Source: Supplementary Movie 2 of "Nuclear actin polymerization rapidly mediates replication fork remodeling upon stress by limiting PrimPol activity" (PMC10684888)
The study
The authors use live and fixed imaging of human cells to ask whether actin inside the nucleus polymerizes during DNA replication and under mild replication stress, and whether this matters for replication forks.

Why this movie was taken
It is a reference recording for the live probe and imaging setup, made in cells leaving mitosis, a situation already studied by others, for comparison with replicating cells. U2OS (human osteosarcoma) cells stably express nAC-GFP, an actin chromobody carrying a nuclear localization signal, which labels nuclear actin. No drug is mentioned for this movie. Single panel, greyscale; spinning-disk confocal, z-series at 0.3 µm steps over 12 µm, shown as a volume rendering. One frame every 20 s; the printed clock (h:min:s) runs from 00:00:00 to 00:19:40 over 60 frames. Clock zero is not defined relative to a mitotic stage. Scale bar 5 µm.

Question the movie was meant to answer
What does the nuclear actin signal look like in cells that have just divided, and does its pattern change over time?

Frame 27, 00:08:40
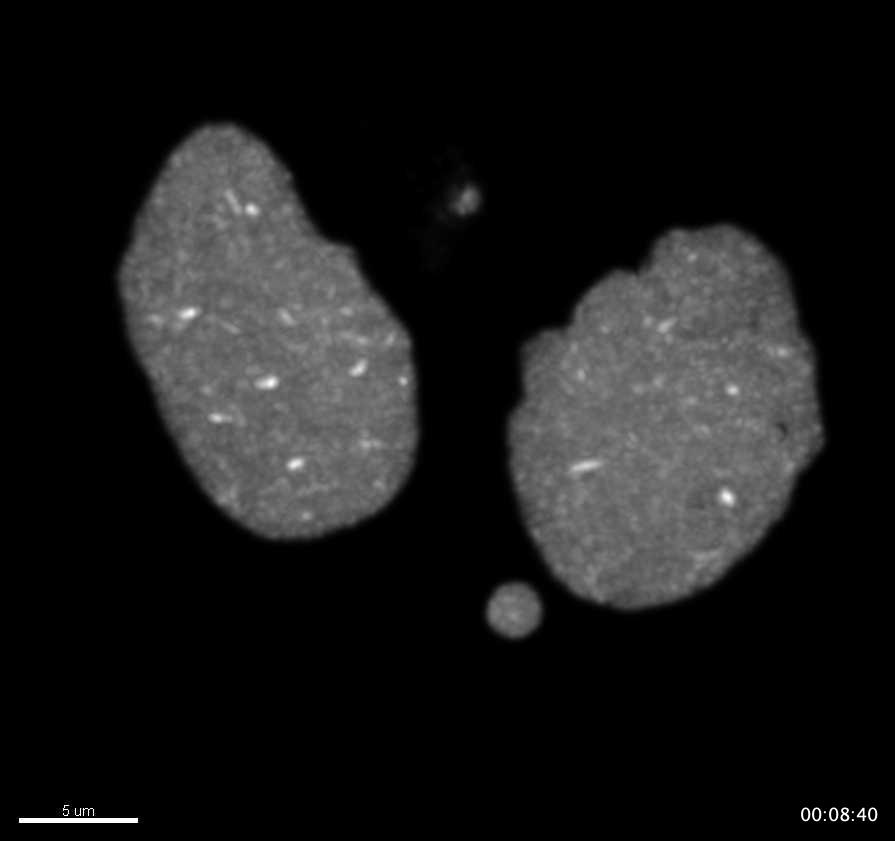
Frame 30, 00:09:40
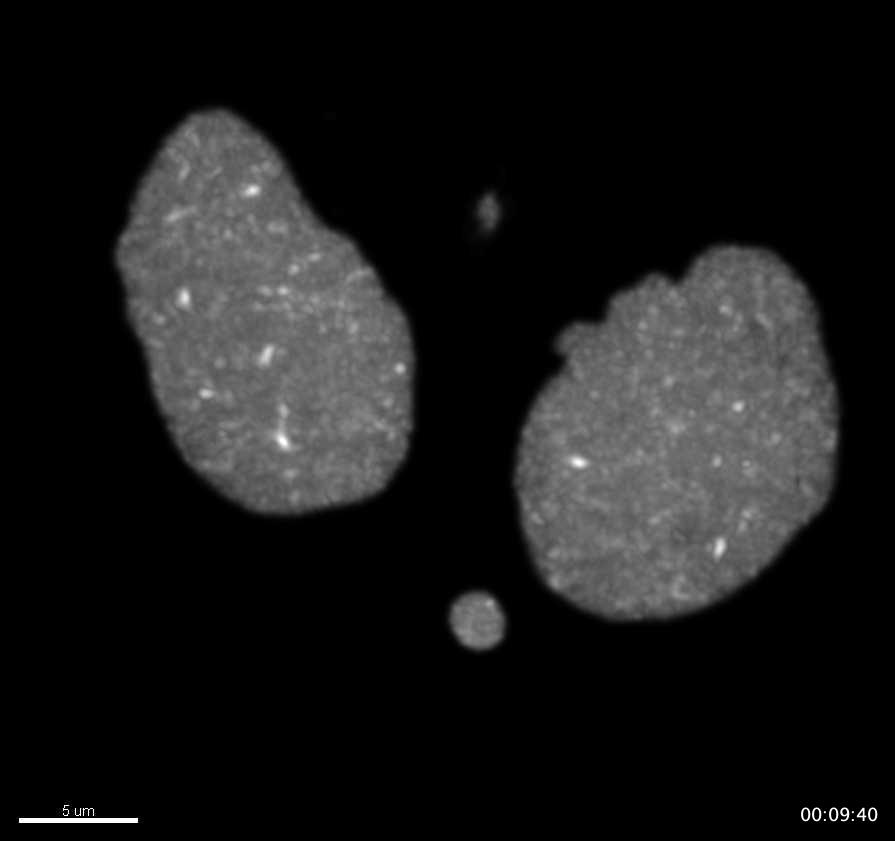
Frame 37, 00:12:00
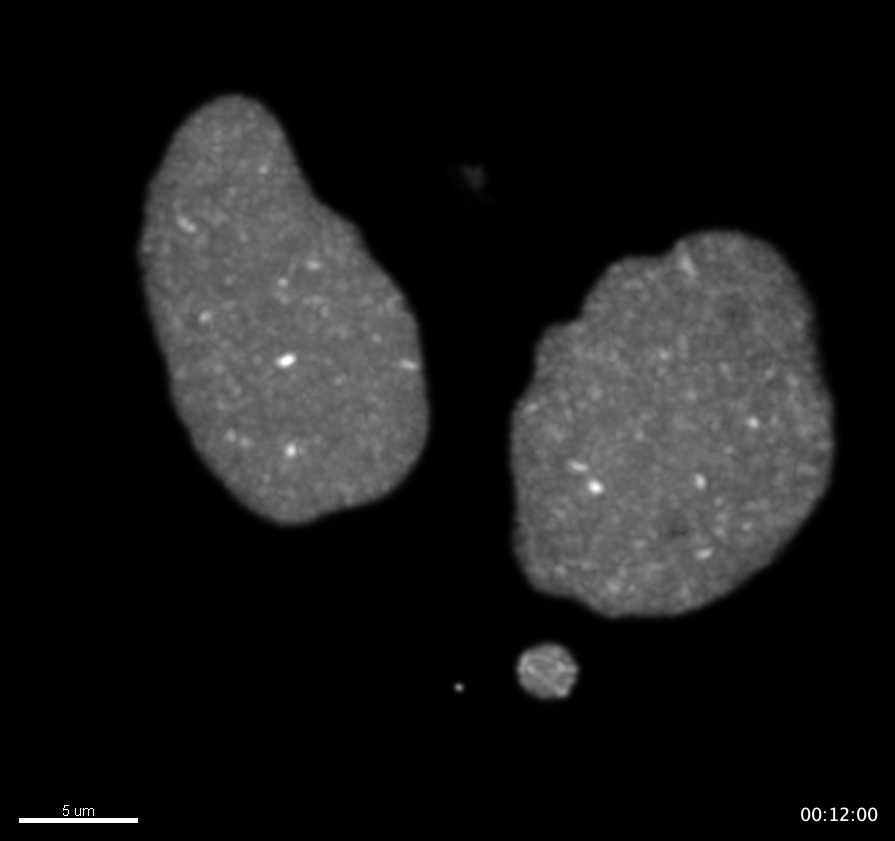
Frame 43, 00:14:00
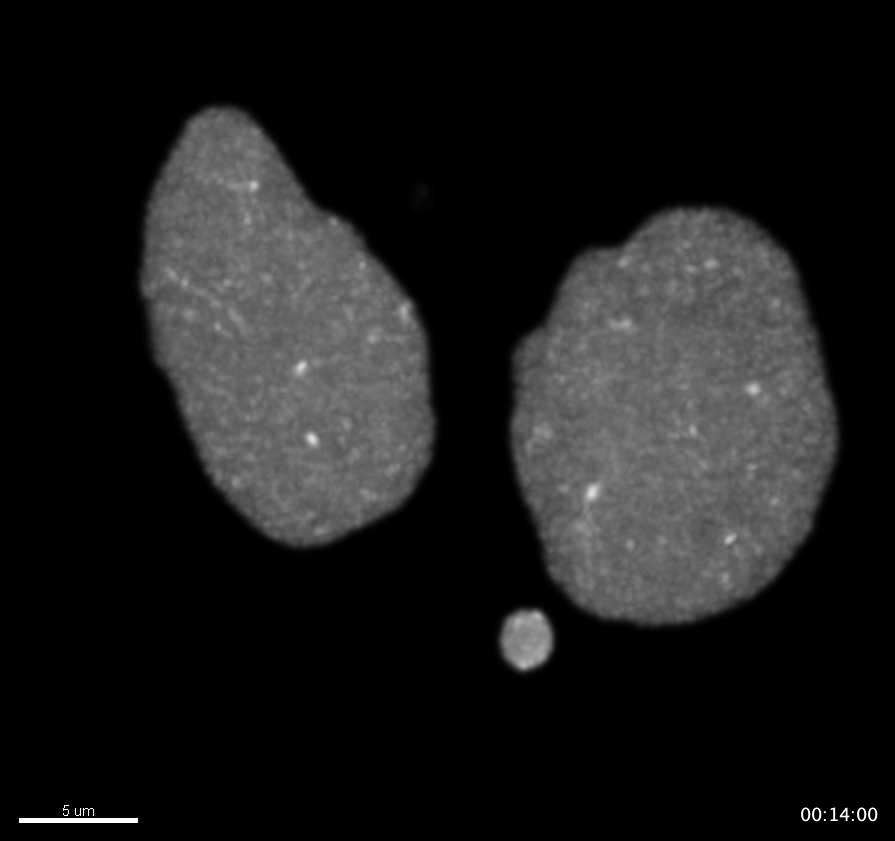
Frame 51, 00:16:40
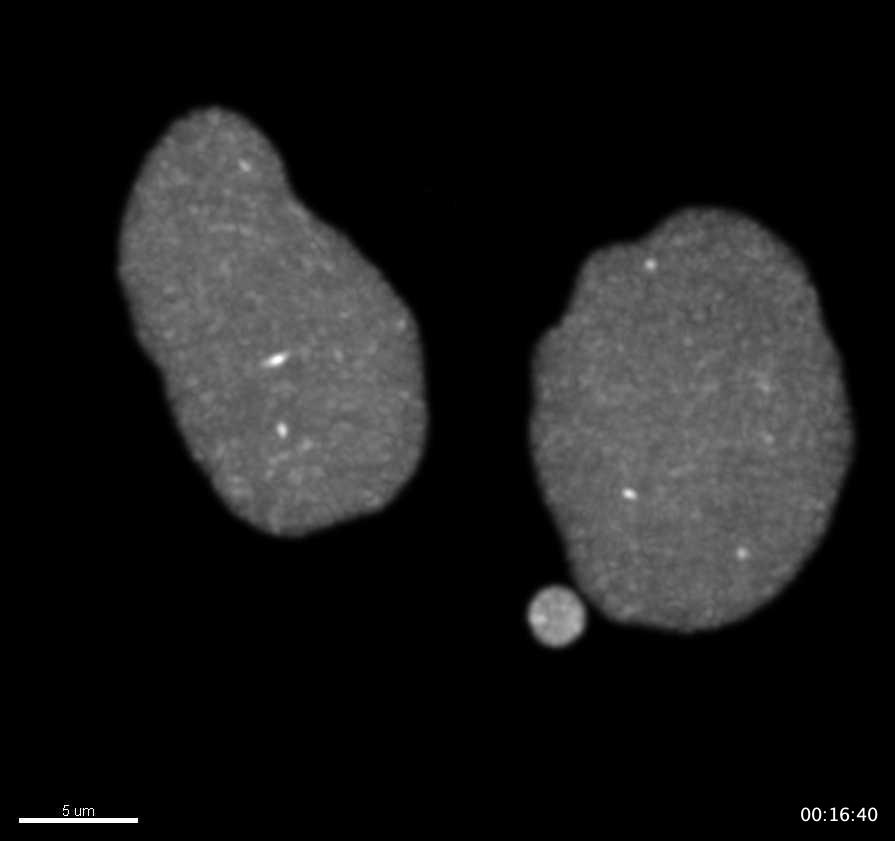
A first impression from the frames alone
The probable micronucleus passes through a one-to-two-minute actin mesh and rim state that the main nuclei do not share. Seen: the body is nearly even at frame 36, crossed by bright lines at frame 37, has a bright rim round a dark centre at frame 39, shows mesh plus rim at frame 41, and is nearly even again by frames 43-44. The main nuclei stay sparse meanwhile. Inference: a micronucleus may assemble actin on its own schedule, perhaps in response to a small envelope breach or to local nucleators. Actin wrapping the outside of its envelope fits the rim equally well. It did not visibly lose its probe, which argues against gross rupture. Frame 38 repeats an earlier image and carries no information.

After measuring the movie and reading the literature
A micronucleus shows a brief actin-probe shell
In one recorded cell pair, a small extra nucleus briefly filled with strands and then a bright rim of actin probe for about two minutes before evening out again, while neither of the two main nuclei formed such a rim.

This rests on one event in one body. Raw z-slices, DNA, lamin and rupture markers are missing, so the side of the envelope, the body's contents and the cause are untested.

Beside two daughter nuclei of a U2OS pair lies a round 2.5 µm body. It gathers nuclear-targeted actin probe throughout, its core going from 86 to 147 grey levels while the main nuclei drop from 104 to 97. A micronucleus with working import fits best; that is an inference.

The sequence described by the first reader is in the pixels. The body is even at frame 36, crossed by strands at 37, wholly ringed at 39, ringed and meshed at 40-41 and near even at 43-44. Rim coverage goes from 0 to 100% and back to 8% by frame 44. Frame 38 is a stale copy. Two qualifications matter. Texture alone does not set the body apart: 10-23% of equal windows in the main nuclei are as uneven, and only the complete ring at frame 39 has no match in 2,000 windows. Also, the body had partial rims and patches in frames 2-8, when the main nuclei were full of filaments. It therefore took part in the early phase and then had a second, fuller episode alone; neither of the two main nuclei formed a rim.

During the rim the centre falls from 126 to 95, and no clear loss of projected signal follows. This suggests that probe moves within the body. The outline grows by about 1.5 px. A blurred-sphere model gives 1.6-2.8 px for an inner shell and about 5 px or more for an outer one of similar contrast, unless the envelope also shrank by 3-4 px. Little probe is left in the cytoplasm. I favour an internal shell at 60%, an outer one at 27% and a small breach at 8%. Whether the core returns exactly to its earlier trend depends on the baseline, so that argument is dropped.

Comparable bursts are known: calcium-triggered filaments start at the inner membrane of ordinary nuclei and last 60-120 s, and an inner actin shell precedes envelope rupture in starfish oocytes. A jump of 1.6 µm came just before, but similar jumps had no rim. The source paper shows the body, unmarked, in an early still and does not mention the event in the passages read. Ten searches found no such burst in a micronucleus; the key mitotic-exit paper was not opened. What remains new is the place and the timing, in one case.

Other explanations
1. Actin on the cytoplasmic face of the envelope (perinuclear rim, or a passing cytoplasmic wave): about 27%. For: ring shape; perinuclear rims form within seconds to minutes of calcium entry (PMC12868199); cycling actin waves exist (PMC5056443, PMC11076292, abstracts only); the body moved 37 px (1.6 µm) at fr 34-35, though it made other jumps of 28-34 px without a rim (fr 9, 24, 44). Against: edge shift small unless the envelope also shrank; interior dips with no net loss; little cytoplasmic probe. Not excluded.
2. Brief envelope breach, resealed, with actin as a response: about 8%. For: the centre dips and the total is slightly under trend at fr 37. Against: no drop in total at fr 39-43 beyond baseline uncertainty; micronuclear rupture is generally irreversible (PMC11445188). A small breach cannot be excluded.
3. Rolling, focus or rendering: about 4%. For: eccentricity 0.57 at fr 39; one stale frame in the file. Against: a ring in three successive valid frames (39-41), strands before it; neighbouring nuclei unchanged in mean intensity; body maximum 203 of 255, so not saturated.
4. Probe displaced by chromatin or condensates: about 1%.

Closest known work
Nearest: PMC6872576 (opened, first half read). Same: nAC-GFP; filaments grow from the inner nuclear membrane and last 60-120 s. Differs: calcium-stimulated primary nuclei in NIH3T3; it calls mitotic-exit filaments longer-lasting.
PMC11549082 (opened, keyword passages): SUN2-INF2, disassembly after 2-4 min; primary nuclei.
PMC7028370 (opened, keyword passages): transient inner F-actin shell in starfish oocytes, followed by rupture within two minutes; here no clear signal loss follows.
PMC12868199 (opened, keyword passages): calcium-induced rim on the cytosolic side, the main rival.
PMC9907832 (opened, keyword passages): Arp2/3 loss makes micronuclei; no returned passage on actin inside them.
PMC11445188 (opened, keyword passages): laser-ruptured micronuclei, no actin assembly reported in returned passages.
Not opened: Baarlink et al. 2017 on mitotic-exit nuclear F-actin, which could contain micronuclei.
Left as new: a brief mesh-to-rim actin-probe episode in a micronucleus, out of step with its main nuclei.

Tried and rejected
Duplicates: only 31/38. Total-signal loss: none clear. A rim in main nuclei at that time: none (right-nucleus rim/inside 0.83-0.87). Micronuclei in Movies 1 and 3: none persistent; Movie 1 fr 2 shows small bright blobs near the nucleus, without a DNA marker, not counted. The claim that the core returns exactly to its trend was dropped: it depends on the baseline window. The claim that no other actin episode occurs in the body was narrowed: partial rims and patches at fr 2-8. CV as proof of difference from main nuclei was dropped; the complete rim at fr 39 carries that. A projected rise of about 10% at fr 40-41 was not read as import, since the rendering overweights bright structures. The jump before the event was not taken as the cause, since similar jumps had no rim. Watershed areas are unreliable when the body touches the right nucleus (many of fr 1-24 and 44-54).

